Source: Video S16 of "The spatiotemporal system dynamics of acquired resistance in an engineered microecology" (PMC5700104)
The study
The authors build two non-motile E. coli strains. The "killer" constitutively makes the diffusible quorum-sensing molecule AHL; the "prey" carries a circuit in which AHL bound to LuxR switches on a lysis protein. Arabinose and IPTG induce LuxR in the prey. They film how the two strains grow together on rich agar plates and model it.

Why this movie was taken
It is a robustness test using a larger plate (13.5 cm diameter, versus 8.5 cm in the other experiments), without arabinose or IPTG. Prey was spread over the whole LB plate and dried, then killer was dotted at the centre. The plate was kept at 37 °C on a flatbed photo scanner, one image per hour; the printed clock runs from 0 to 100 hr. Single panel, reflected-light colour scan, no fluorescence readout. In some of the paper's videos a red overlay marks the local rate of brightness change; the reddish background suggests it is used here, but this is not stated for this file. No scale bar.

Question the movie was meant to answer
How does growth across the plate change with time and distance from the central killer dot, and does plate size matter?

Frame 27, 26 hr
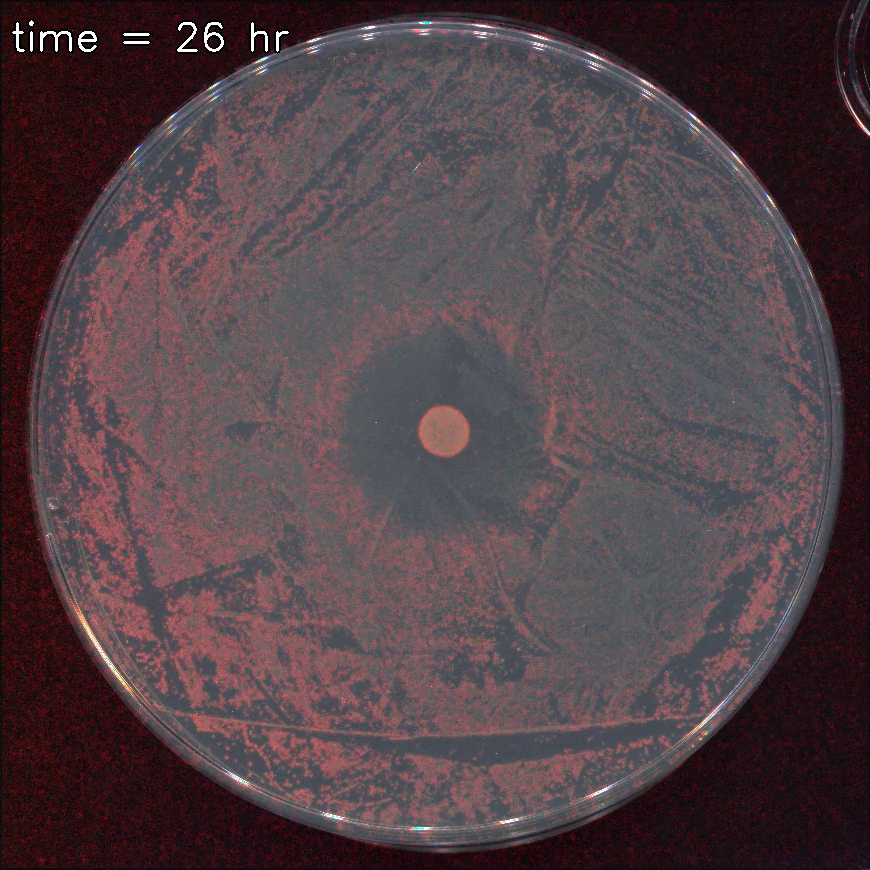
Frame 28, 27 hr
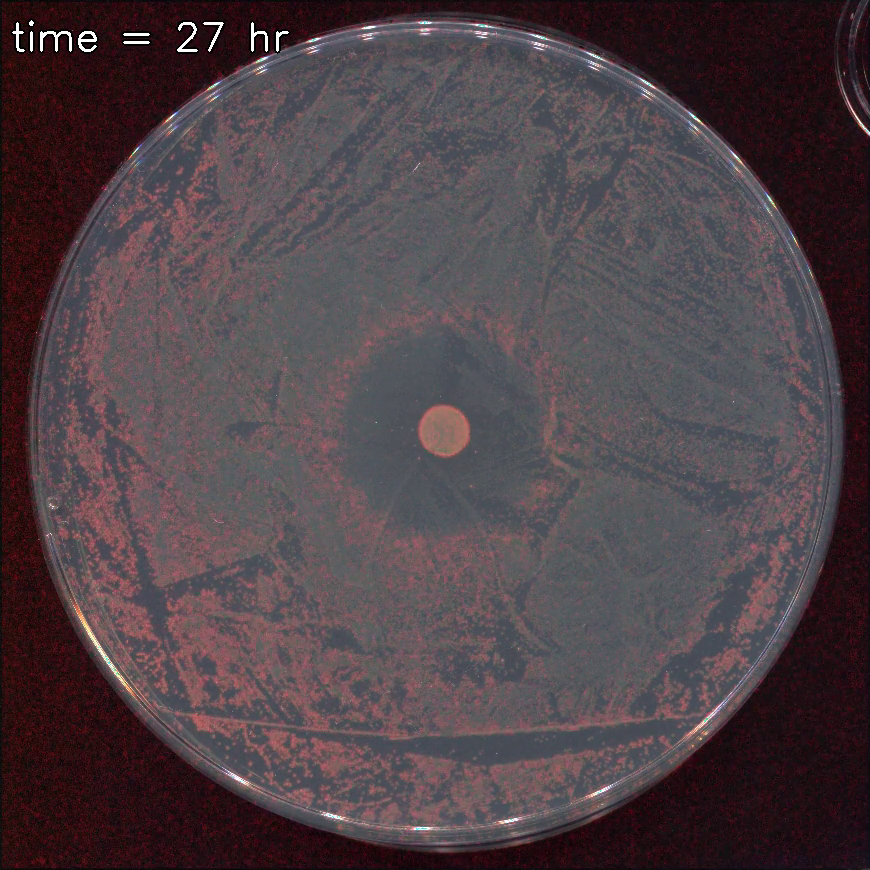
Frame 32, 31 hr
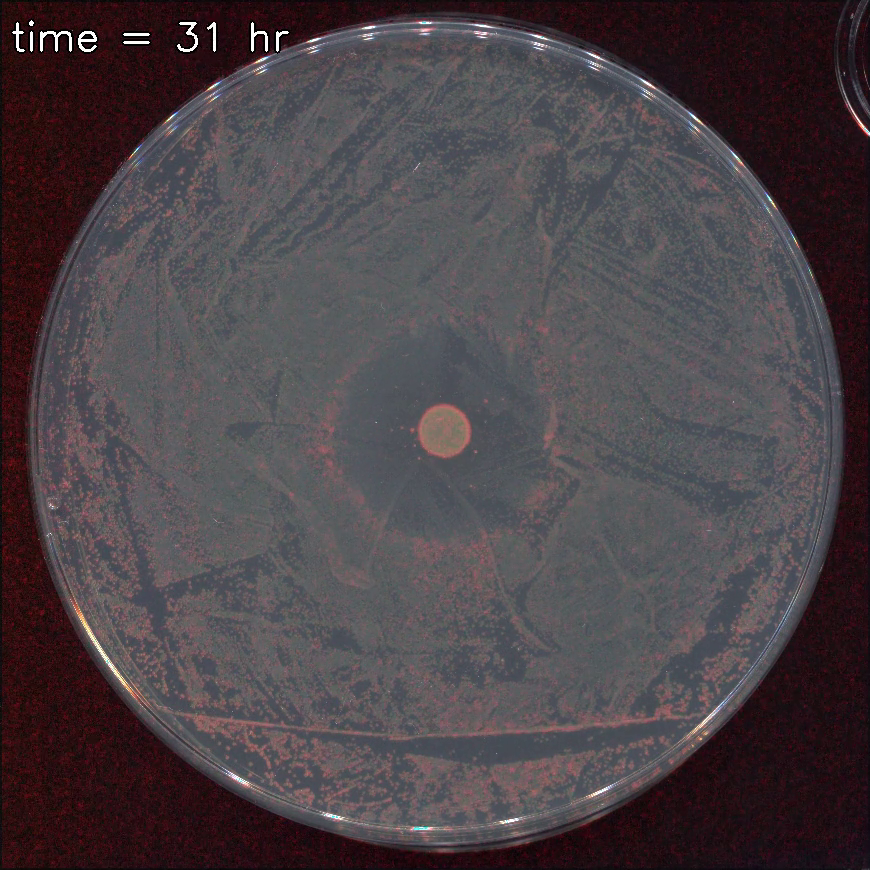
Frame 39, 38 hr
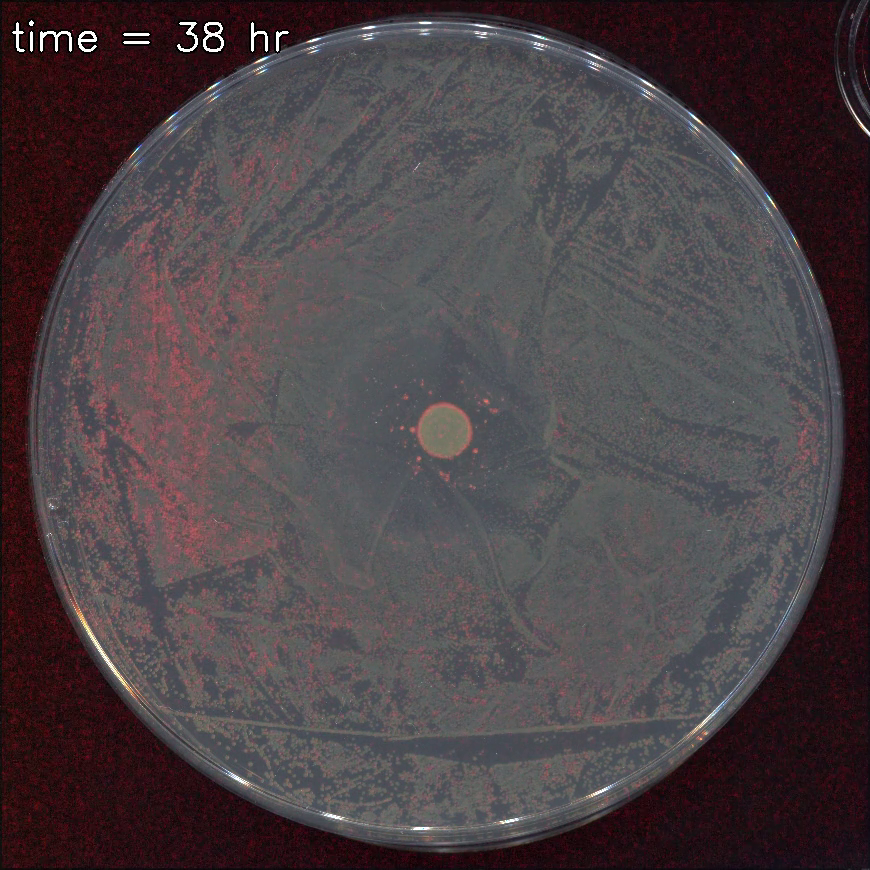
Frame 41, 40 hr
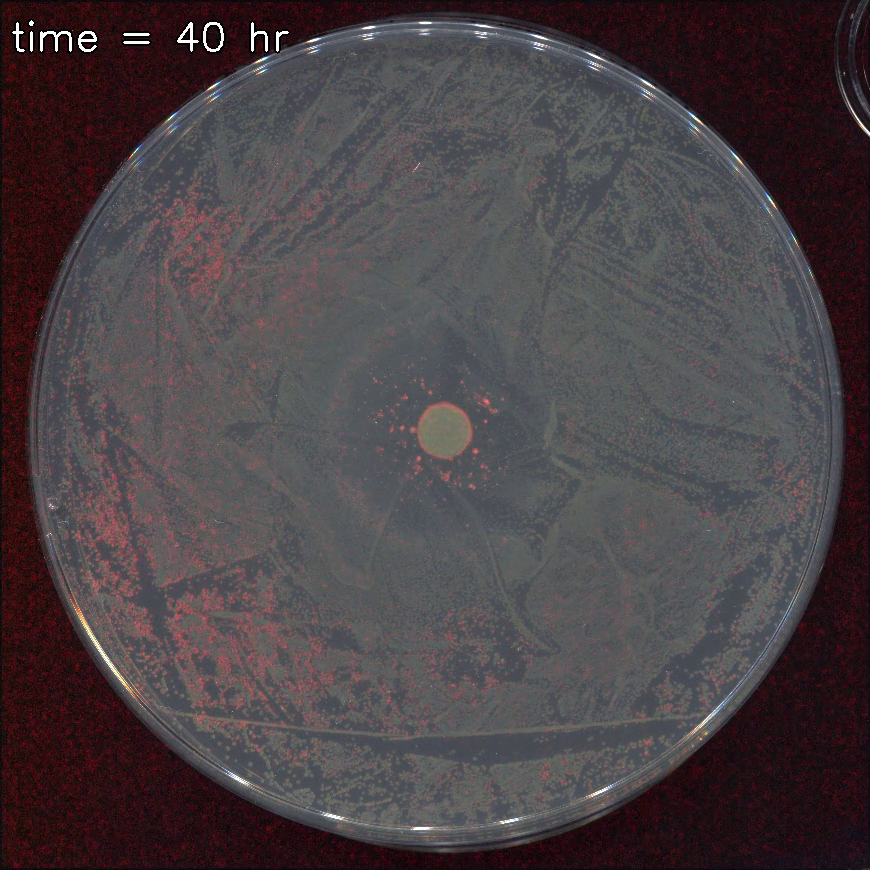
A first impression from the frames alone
Colonies escape the killer's zone first where AHL should be highest, then appear progressively outward. Seen: the first discrete colonies appear within a few millimetres of the killer at about 31-34 hr. By 38 hr nearly all lie close to it, and sites nearer the zone border fill in only by about 42-50 hr. Established: AHL from a central source should be most concentrated beside the killer, so simple dose-dependent survival predicts the opposite order. Inference: (a) the earliest and strongest arrest leaves the most unused food and the strongest selection for circuit-broken prey; (b) the killer changes nearby agar in a helpful way, for example by leaking nutrients, raising pH so AHL decays, or degrading a selection antibiotic so that plasmid-free prey grow as satellites (antibiotic use is not stated here); (c) splashed killer cells, less likely because the dotted killer was visible by about 7-8 hr.

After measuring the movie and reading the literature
Surviving prey colonies tend to appear nearest the killer first
On a plate where one engineered bacterium kills its neighbours with a diffusing signal, surviving prey colonies tend to become visible first close to the killer and later further out, most likely because mutants that can no longer be killed find the least competition there.

The killer makes AHL, and AHL switches on lysis in prey, so prey beside the killer might be expected to fare worst. Yet discrete colonies in the stalled zone tend to appear near the killer first. In the green channel, which the overlay barely alters, 26 of 287 colonies were up by 34 h and none of the 112 beyond 13 mm was among them. Median onset rises from 34 h beside the killer to 43 h near 15 mm, in four of four quadrants and beyond shuffling. It is a broad trend: 22 of the 32 innermost colonies came later than 34 h, and some very early ones sat at 8-11 mm.

The trend is positive in 3 of 3 opened films with killer and ordinary uninduced prey, but clear only in S16 and S4. In S12 it is weak, and the very first colonies are not beside the dots. In S4 the first 12 colonies precede the outward dimming wave that the paper says colonies follow.

The cause is untested: no colony here was typed. I favour competitive release. The two resistant survivors sequenced, from induced plates, had broken lysis genes. Such cells ignore AHL dose and should do best where sensitive rivals stopped earliest, which is beside the killer, where the lawn is thinnest. The paper already suggests better growth close to the killer. One measurement goes against the simple form: at equal distance, denser early lawn goes with earlier colonies, and distance matters even at equal lawn.

The killer may also change the agar. In 2 of 2 opened resistant-prey films, where the paper reports no pattern, a second brightening phase starts at the killer near 19 h and reaches about 30 mm by 33-37 h. The ring is seen; a killer-specific benefit is not shown. A dense dot of resistant prey was never tried, the final gain is similar near and far, the S6 ring is not of constant speed, and S4's colony order is much slower. The AHL-spot film, without killer, also has a weak inside-first order, although with inducers and an empty centre. I therefore put the link between this ring and the survivors of S16 at 0.2.

The finding is partly in the source paper: near colonies are pictured and their faster growth is suggested, but the timed order is not plotted. The principle is known; what is left is a measured case. Spotting resistant prey or an AHL-null killer, with a pH dye in the agar, and typing early colonies would decide.

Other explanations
1. Killer-made permissive change spreading outward (pH, nutrients, cross-feeding), about 20-25%, possibly in addition. For: 2 of 2 opened resistant-prey films show a second brightening phase starting at the dot near 19 h and reaching about 30 mm at 33-37 h; in S16 the ground between colonies brightens slightly from about 40 h near the killer and 42-44 h further out. Against: in S6/S7 the size of the second gain is similar near and far (10.5 to 8.8 and 9.3 to 7.3), so timing changes more than amount; S4 medians (41, 57, 70 h over about 6 mm) are far slower than that ring; the S16 ground had a small earlier rise and fall at the outer zone (0.69 at 32 h, about 0 at 38 h); S2 has a weak inside-first order without killer. No test separates a killer-specific effect from any dense inoculum.
2. Splashed killer cells, below 5%. (G-B)/G is 0.81 in the killer, 0.58 in the 26 earliest colonies, 0.54-0.57 in later ones and 0.55-0.57 in lawn. Against this dismissal: colonies nearer the killer are slightly yellower (rho -0.27), and two or three early ones reach 0.70-0.72, so a few cannot be excluded.
3. Antibiotic breakdown and plasmid-free satellites, about 5%. Plates held ampicillin and chloramphenicol; both strains carry both markers, and no marker test was made.
4. Detection or overlay artefact, below 5%. Order survives several thresholds and brightness matching.
5. AHL decay or tolerant non-mutant prey, 5-10%; not testable here. 76 of 434 picked colonies were AHL-sensitive.

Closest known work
Nearest, opened: PMC5700104 (source). Same plates; pictures near colonies, suggests that proximity favours growth, shows resistant mutants. Left as new: the measured inside-first timing, its start before the wave in S4, and the ring in resistant prey.
PMC4778110 (opened, passages): proposes that resistant neighbours of an antibiotic producer profit from killed cells. Same principle; the passages read give no distance-ordered timing.
PMC8417073 (opened, passages): nearby susceptible cells help resistant mutants establish on agar, mainly through drug breakdown; no central source.
PMC4817691 (abstract only): resistant colonies can locally detoxify medium; bears on the satellite rival.
Two searches for a second-growth front seeded by a dense colony found nothing close; that is a short search, not proof of absence.

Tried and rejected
Overlay artefact, chance order by shuffling, brightness and crowding bias by partial correlation and a matched subset of 90 colonies, and killer splash for most colonies by colour were rejected. Local lawn crowding as sole cause failed: wrong sign at fixed radius. A sharp synchronous front in S16 failed: rho 0.28 with wide scatter. The S6/S7 ring fits a straight line better than radius-squared (r 0.98 against 0.93; 0.995 against 0.97), but the S6 ring speeds up outward, 1.3 then 2.1 mm/h, so constant speed holds only for S7 (1.4 then 1.5). Not run: S5 (prey alone) and S8 (five-movie limit), genotyping, AHL-null killer, resistant-prey dot.

